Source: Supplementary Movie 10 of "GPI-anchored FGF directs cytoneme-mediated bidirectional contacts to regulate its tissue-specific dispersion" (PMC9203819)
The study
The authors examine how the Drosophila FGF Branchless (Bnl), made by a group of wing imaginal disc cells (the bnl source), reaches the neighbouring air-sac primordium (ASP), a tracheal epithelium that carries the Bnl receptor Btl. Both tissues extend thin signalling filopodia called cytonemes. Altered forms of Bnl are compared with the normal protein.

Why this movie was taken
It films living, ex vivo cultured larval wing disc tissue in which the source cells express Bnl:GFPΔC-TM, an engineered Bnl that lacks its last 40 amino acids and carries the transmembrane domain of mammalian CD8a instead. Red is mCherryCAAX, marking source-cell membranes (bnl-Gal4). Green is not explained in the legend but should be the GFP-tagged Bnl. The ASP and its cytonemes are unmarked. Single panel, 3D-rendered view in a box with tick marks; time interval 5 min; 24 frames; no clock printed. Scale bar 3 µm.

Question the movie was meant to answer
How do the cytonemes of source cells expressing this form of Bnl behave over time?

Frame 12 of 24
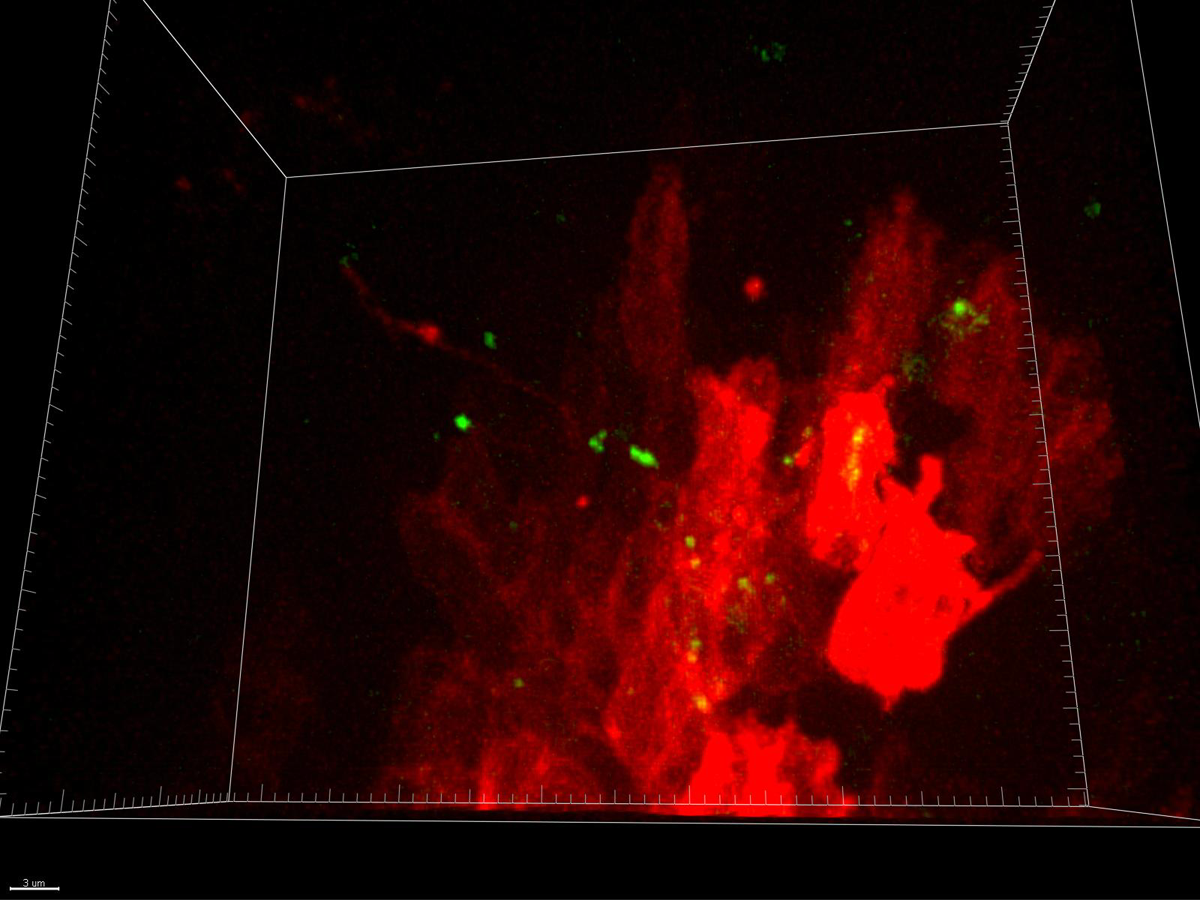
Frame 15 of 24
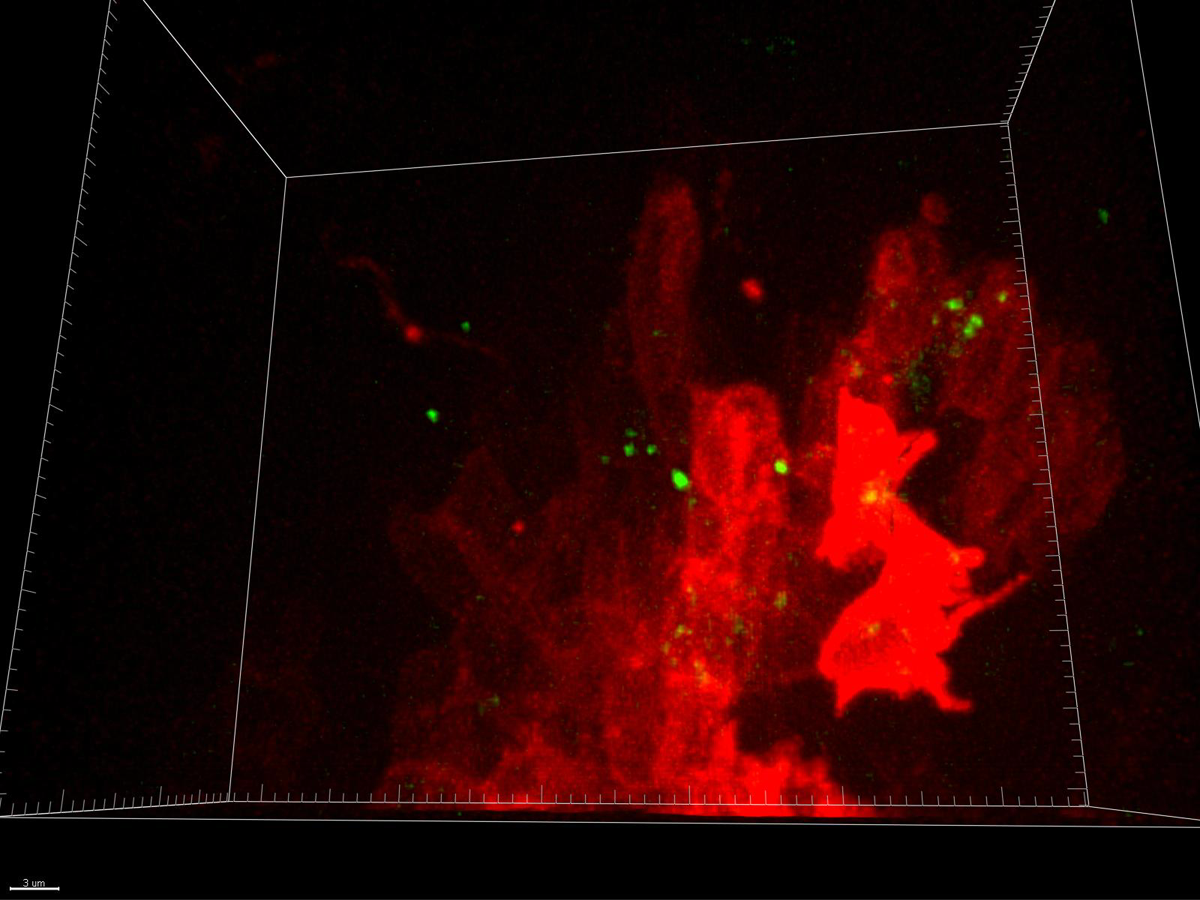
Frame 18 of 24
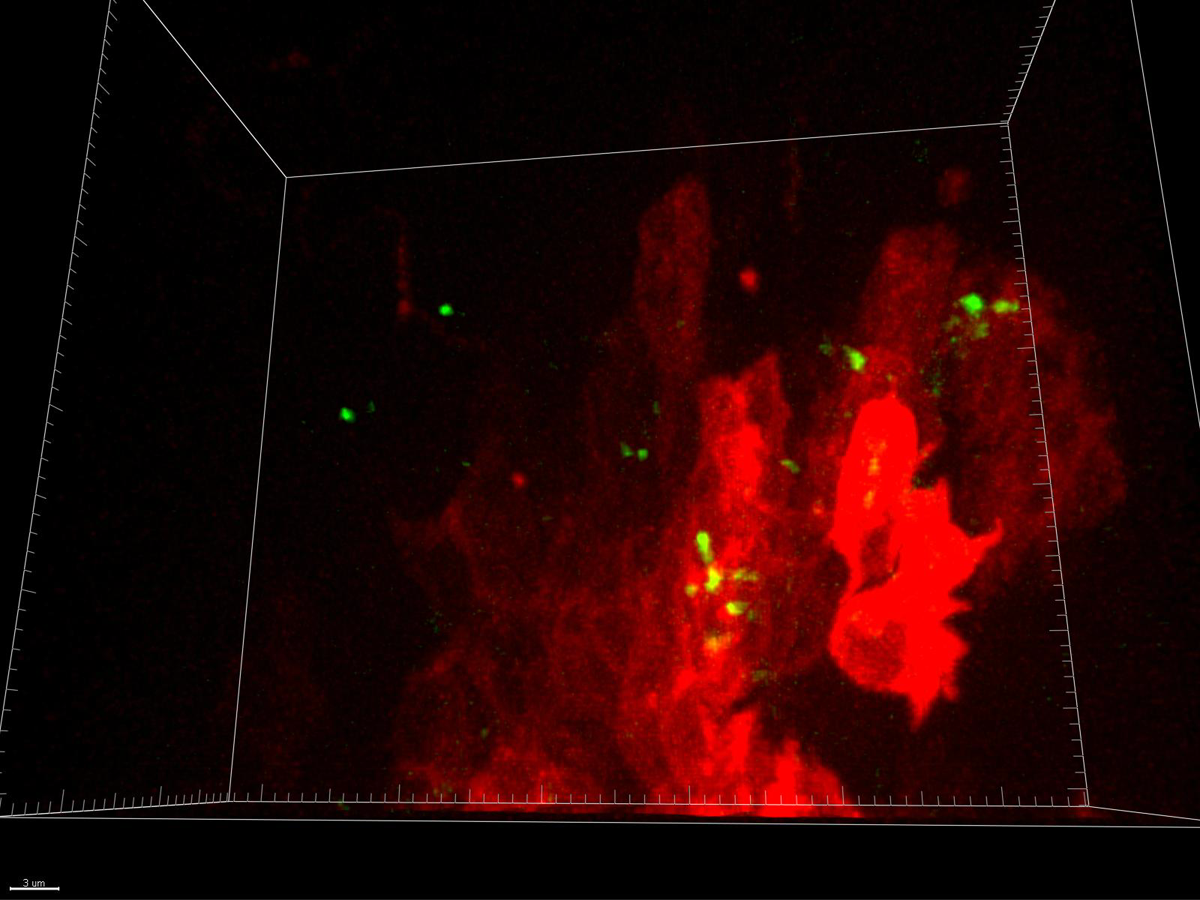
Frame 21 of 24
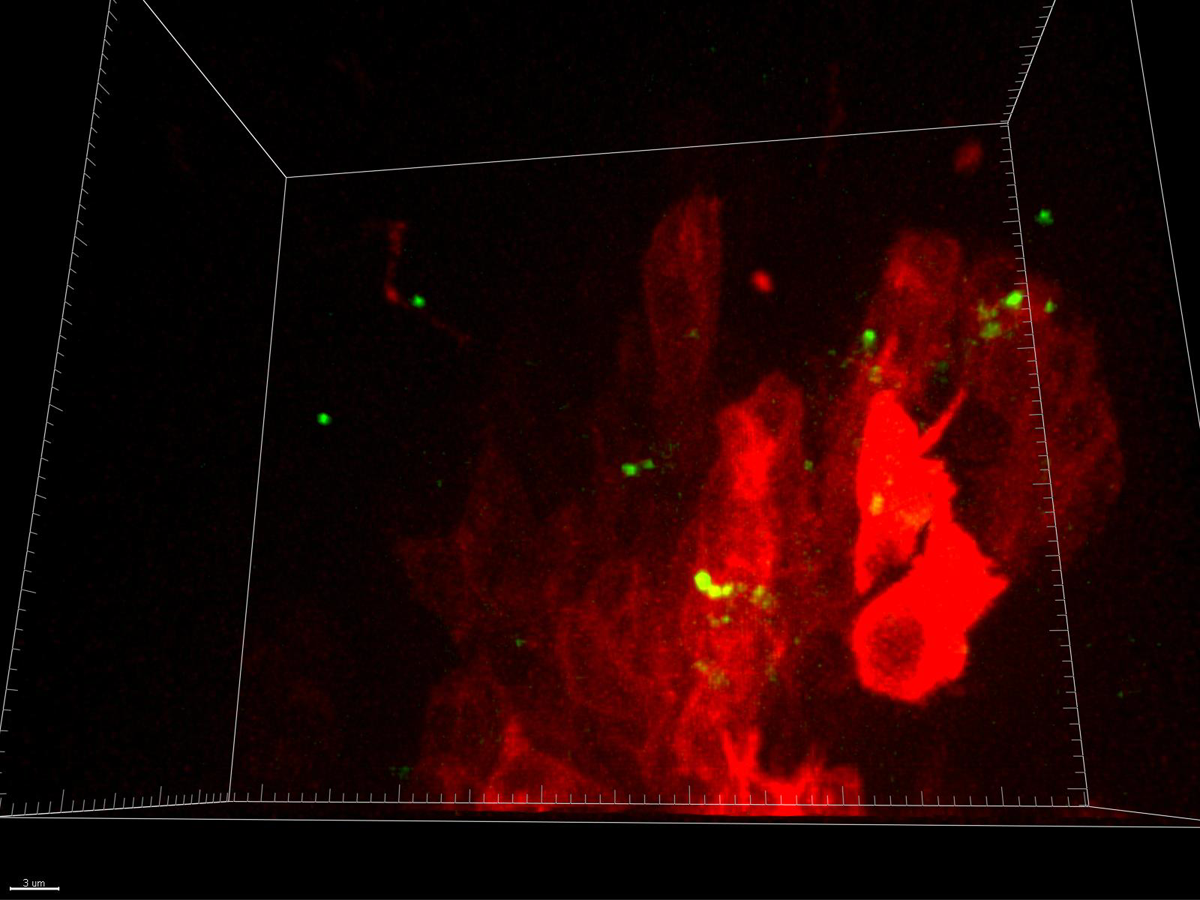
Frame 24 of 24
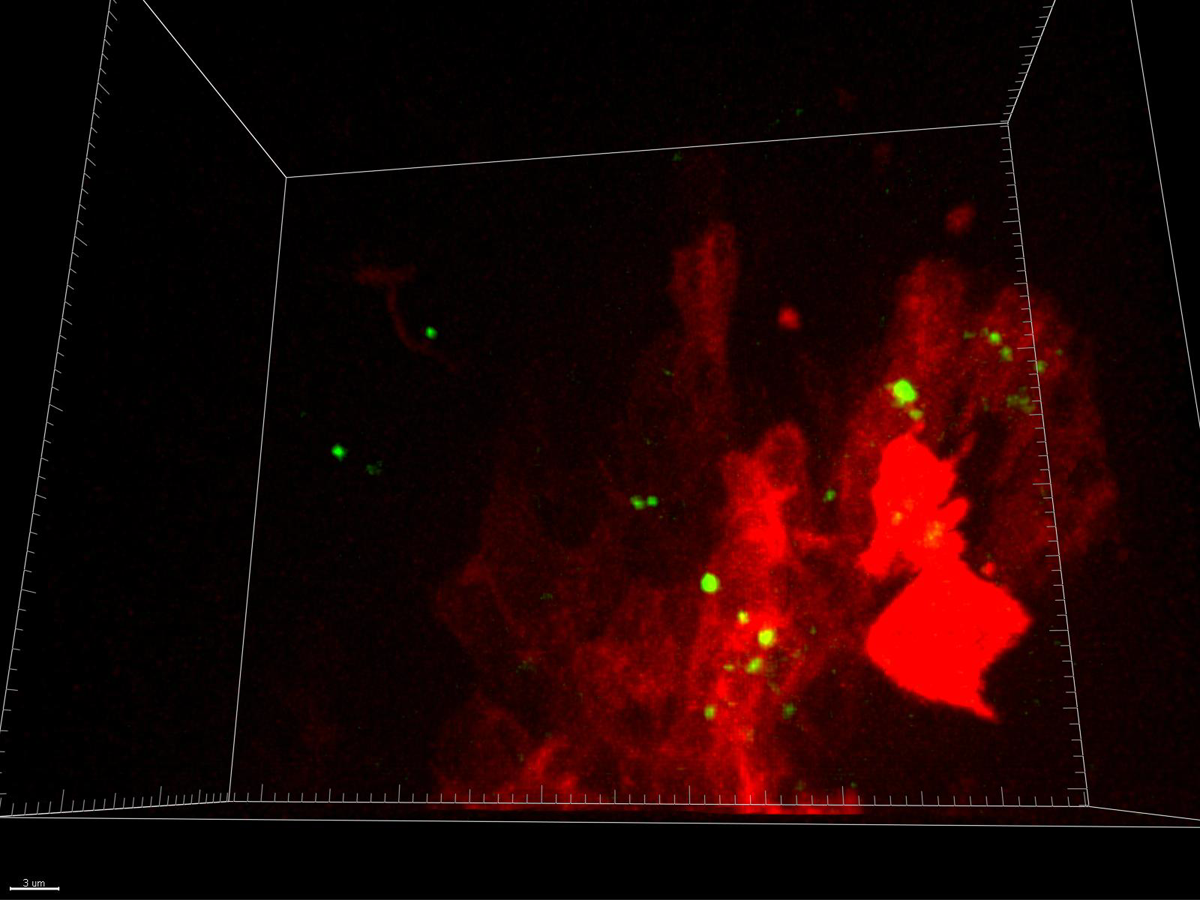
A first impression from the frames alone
A cytoneme piece cut off from its source persists and reshapes for nearly an hour. Seen: the shaft toward the source is no longer visible from about frames 13-14, yet the outer piece stays out, curls, hooks and ends with a knob and crossbar. Known: a filopodium normally withdraws into its cell, and a severed membrane tube often beads or is cleared. Inference: a membrane-spanning Bnl that resists release could hold the piece on Btl-bearing ASP membrane until the shaft parts. The receiver is unmarked, so what holds the piece is unknown, and an unresolved thin link remains possible.

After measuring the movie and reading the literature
A signalling filament piece left outside its cell
One thin piece (about 10-14 µm) of signalling filament from fly wing-disc cells carrying a non-releasable FGF loses any visible link to those cells and stays out, bending and changing shape, for at least 55 minutes.

What is untested comes first. The receiving tissue is unmarked, there is no actin marker and no matched wild-type source movie of this length, so neither the cause of the break nor what holds the piece can be settled here. Everything below rests on one piece in one movie.

Wing-disc source cells here carry a form of the fly FGF Branchless that is fixed in their membrane. Three of their long processes can be followed. The two upper ones shorten into their cell and leave nothing visible. The lower one leaves a piece. Its shaft thins over frames 9-12, and beyond the inner end of the piece the red contrast falls from 39, 21, 13 and 14 to 2.0-3.5 in 12 of 12 later frames, equal to background. An artificial line about half as bright as the frame-12 shaft would usually have been found; a much thinner one would not. The piece, roughly 10-14 µm long, stays to the end of the film, 55 minutes. It goes slack, grows a side branch, and ends with a knob and crossbar. Its red signal about halves while a free red blob holds steady, although the source region dims too.

Rechecking weakened the simple story. The lower process is two strands side by side in frames 4-8, and the knob of the later piece lies on the second strand, which has no clear link of its own to the source in frames 4-6. A thin line does join knob and stump in frames 10-12. I therefore put parting of this process at 55%, a piece already separate at 20%, and an unseen tether at 15%.

Adhesion through anchored Branchless is plausible but not shown. Most Branchless dots sit toward the source, and about one dot travels with the piece.

The paper already states that this form of Branchless leads to broken cytonemes and source membrane absorbed by the air sac, citing Movie 11, with stills. Its length traces (Supplementary Fig. 6h) do not mark breaks. Movie 11 shows strands parting but is too jumpy to follow a piece; Movies 2 and 6 show no such piece but are not matched controls. Outside this paper, pruned Wnt8a cytoneme tips and airineme vesicles left on target cells are the same kind of event. What remains new is a timed record of a single piece, and a caution that a film offered as evidence of longevity may also contain a break.

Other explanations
1. The piece was already a separate strand or earlier fragment lying beside a cytoneme that then retracted normally: 20%. For: knob strand beside the shaft in frames 4-6, sideways step in frame 9. Against: thin line from knob to stump in frames 10-12.
2. Very thin tether remains: 15%. For: gradual thinning; detection limit about half the frame-12 brightness. Against: inner end moves and the piece slackens.
3. Shaft left focus or the imaged volume: 8%. For: source region dims and moves. Against: Methods give 30-50 µm stacks.
4. Piece from an unrelated cell: 2%; red label is source-specific by design.
These and the best explanation concern origin and sum to 100%.
Separate question, cause: culture or light damage, about 25% as a contributor, not tested. Self-driven motion of the piece, about 15% if severed; dragging by unmarked membrane explains the same shapes.

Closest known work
Nearest: PMC9203819 (source, passages opened): same tissue and Bnl form; reports breakage and source membrane in ASP. Left as new: a timed record of one piece outside its cell for 55 min.
PMC6086664 (passages opened): Wnt8a cytoneme tip pruned after delivery, cluster endocytosed; small tip, not a 10 µm piece.
PMC4764569 (passages opened): airineme vesicles left behind when projections retract or fragment, persisting on target cells; different structure and organism.
PMC11257967 (review, passages opened): scission of protrusion tips by pulling.
PMC8131103 (abstract only): Ihog trans-adhesion stabilises cytonemes.

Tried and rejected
Least-cost-path gap test failed its positive control in frame 12 (z=0.7) and was replaced. Automatic lengths broke at faint arms and were dropped. Column-wise shaft brightness was contaminated by neighbours. Bleaching alone rejected by the stable free blob. Repeated frames rejected. My first reading, that a single filament broke, was weakened by the two-strand history found on rechecking. Literature searches on severed cytonemes, scission, trogocytosis and motile cell pieces found no closer case; the index covers titles and abstracts only.

